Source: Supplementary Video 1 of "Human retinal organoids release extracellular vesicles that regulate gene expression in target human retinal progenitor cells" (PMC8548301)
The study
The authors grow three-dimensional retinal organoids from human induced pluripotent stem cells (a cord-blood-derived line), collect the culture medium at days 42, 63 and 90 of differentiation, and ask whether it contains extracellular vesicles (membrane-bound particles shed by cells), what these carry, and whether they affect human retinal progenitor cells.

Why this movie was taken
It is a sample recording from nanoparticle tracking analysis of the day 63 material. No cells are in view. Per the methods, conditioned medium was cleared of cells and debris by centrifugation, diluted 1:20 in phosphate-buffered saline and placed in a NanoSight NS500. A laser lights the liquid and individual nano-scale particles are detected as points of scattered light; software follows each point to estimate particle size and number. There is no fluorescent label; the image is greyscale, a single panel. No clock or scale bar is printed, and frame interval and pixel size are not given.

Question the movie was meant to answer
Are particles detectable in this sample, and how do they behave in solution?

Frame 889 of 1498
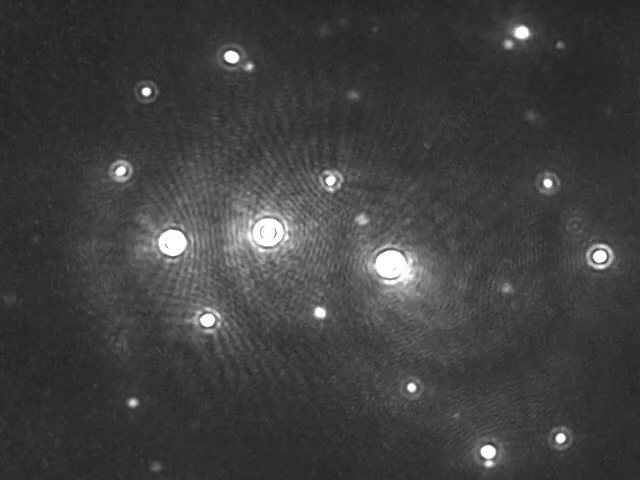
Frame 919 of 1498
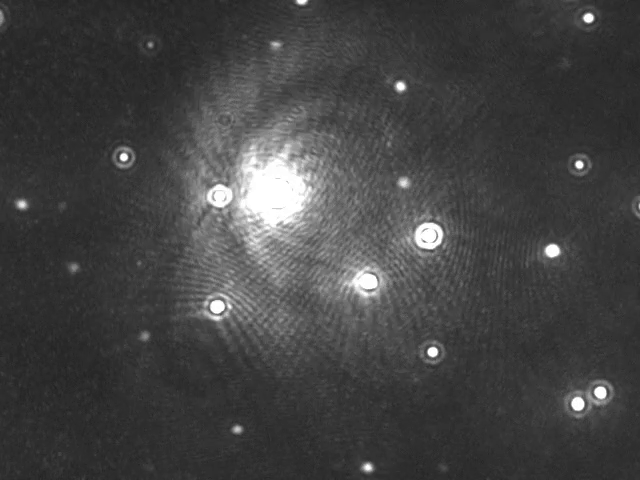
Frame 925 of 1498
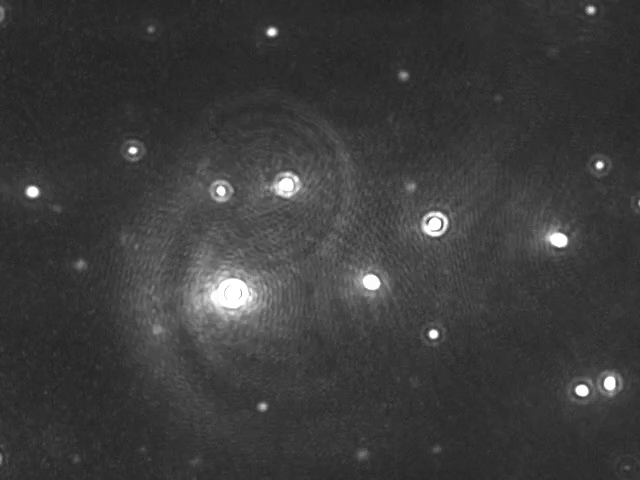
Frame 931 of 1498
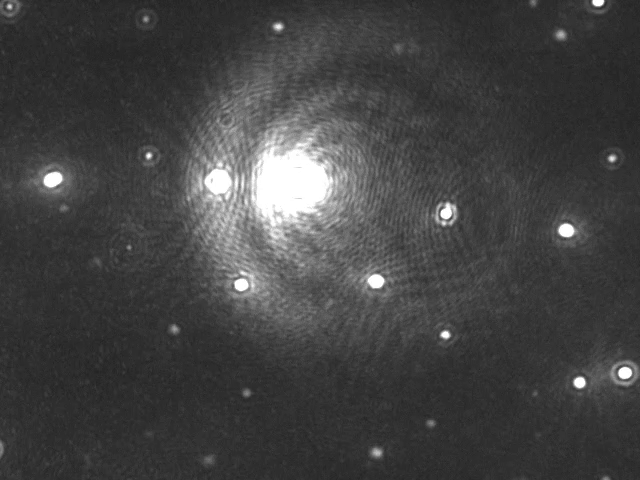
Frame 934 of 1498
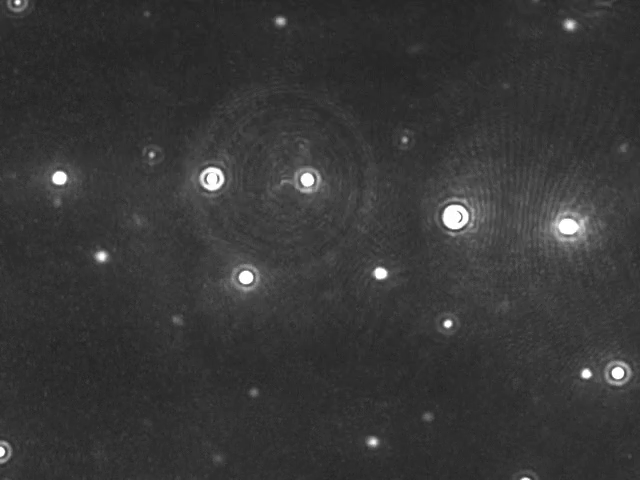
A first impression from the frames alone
One particle switches between ordinary and extreme scattering faster than movement through depth easily explains. Seen: the same body is saturating with broad glare at 919, a compact ringed spot at 925, saturating at 931, compact and ringed at 934, and glaring again at 941. Its ordinary-state ring pattern is broadly similar at 925 and 934. About two thirds of frames are repeats, so a label gap of three frames is probably only about one distinct image, and the body moves sideways by only a few core widths over the whole series. Established: Brownian steps are about as large along the optical axis as in the plane. Inference: steps this small should not carry the particle into and out of the beam or focus repeatedly, so a brief specular-type glint from a rotating, non-spherical body becomes the leading explanation. Candidates are a plate-like or rod-like aggregate, a membrane sheet, a mineral or calciprotein crystal, or a pigment granule if the organoids contain pigmented epithelium. A smooth round vesicle should not behave this way. The notes left rotation, depth and interference about equal; ring stability and small steps shift the balance toward rotation.

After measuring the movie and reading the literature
A large particle flashes between successive images
One unusually bright, slow particle in organoid medium flashed on and off between successive analysed images for about three seconds, which fits a large uneven clump or debris fragment tumbling in the laser, an effect already described for this instrument, although tumbling itself was not measured.

What would prove tumbling is missing: faster sampling, polarised detection and bead controls cannot be run on this file. The cause below is inferred.

The medium bathing the organoids was imaged as drifting points of scattered light. One body brightens enormously and dims again between decoded images. This is real. On one drifting path its core area is 8704, 531, 637, 13248, 260, 708 and 5201 px at 919, 925, 928, 931, 934, 937 and 940, and its glare varies about 7-fold. Other bodies do not change with it.

Two premises need correction. The 'repeats' are probably just the decoding stride: all 500 decoded images differ, and diffusion matches the paper's roughly 130 nm peak only at 0.12 s per image, consistent with a published 25 frames/s, 60 s protocol. The large ring has counterparts around other bodies, so its stability does not test depth.

A better test is memory. A body drifting through a smooth beam should change gradually, as ordinary bodies do. In 910-982 this body's values are independent (ratio 2.11; white noise 2), beyond simulated smooth depth walks (95th percentile at most 1.41). Three results limit this. The stretch was chosen because it flashes. Memory returns later in the same track, and 0 of 7 strong flarers are clearly memoryless throughout. And simulated axial fringes of 2 um or less also erase memory, though ordinary bodies, moving further per step in the same beam, keep theirs.

Mobility adds support. The body is slow, about 405 nm sphere-equivalent (simulated range 287-1041), and 7 of 7 strong flarers out of 87 bodies are slower than the median of the rest. Spheres of 300-600 nm lose orientation in about 3-26 ms, while a 142 nm vesicle takes 0.34 ms and would average out during an exposure. Size alone makes bodies bright, however, so slowness shows that flarers are large, not that they are uneven.

I favour rotation of a large non-spherical particle at about 0.55, with depth or beam position adding slow changes. An ordinary aggregate or debris fragment suffices; crystal, pigment and membrane sheet cannot be told apart.

The source paper does not discuss it. PMC5543194, on the same instrument, already says rotation of non-spherical particles makes scattered light flicker. This is one example of a known effect, useful mainly as a caution that not every bright point here need be a vesicle.

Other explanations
Depth motion through a smooth beam or focus, about 0.12. Simulated walks with 0.58 um steps have median ratio 0.39-0.54 and 95th percentile up to 1.41, against 2.11 seen. It may well supply the slow part.
Depth motion through fine axial fringes, about 0.1. This went against my earlier exclusion: simulated fringes of 2 um period or less give medians 1.70-2.03 at 0.58 um steps, so the memory test alone cannot exclude them. Against: ordinary bodies take larger steps (0.9 um) through the same beam but keep memory.
Interference with neighbours or patterned illumination, about 0.13. Fringes between bodies are visible at 919 and 940; neighbours do not flash in step.
Close doublet or identity mix-up, about 0.07. Core elongated at 922 and 949; an orbiting doublet would itself be a form of rotation.
Gain or laser change, 0.01. Repeated or spliced frames, below 0.01.
Flow- or light-driven tumbling is not separable from Brownian tumbling. Crystal, pigment and membrane sheet are untested; 'specular' glint is unproven. Beam position probably sets the envelope (flares shrink above y about 105 px).

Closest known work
PMC5543194 (opened by keyword) is nearest: an NS500 validation study stating that rotation of non-spherical particles, especially high-aspect-ratio ones, makes scattered light flicker and perturbs tracking, and that agglomerates obscure small particles. Same instrument and effect. What is left here: one measured example in organoid medium, and low mobility in 7 of 7 strong flarers.
PMC10339794 (opened): tumbling of single gold nanorods measured by intensity autocorrelation, microsecond scale.
PMC10912601 (opened): orientation-driven intensity fluctuations give nanoparticle shape, with structured polarised light.
PMC3760643 (opened): NTA of vesicles cannot tell aggregates from large vesicles; no flicker passage returned.
PMC11477862 (opened): scatter NTA cannot tell vesicles from protein aggregates or precipitates.
PMC6600421 (opened): aggregates seen as strong scatterers in NTA.
PMC4021069 (opened): dark-field NTA; no flicker passage returned.
PMC13084620 (not opened, abstract only): rotation and shape by light scattering.

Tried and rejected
First tracker broke on flaring bodies, replaced in a check. A check printed a neighbouring body by mistake; its 4-pair target mobility is discarded. Ring radius as depth gauge rejected; the automated ring search is noisy. Global flicker rejected. An earlier claim of a second body flashing the same way at 1216-1345 is withdrawn: it flares but keeps memory over its full track (p near 0). Eight searches plus a check, which gave the one direct statement, PMC5543194.

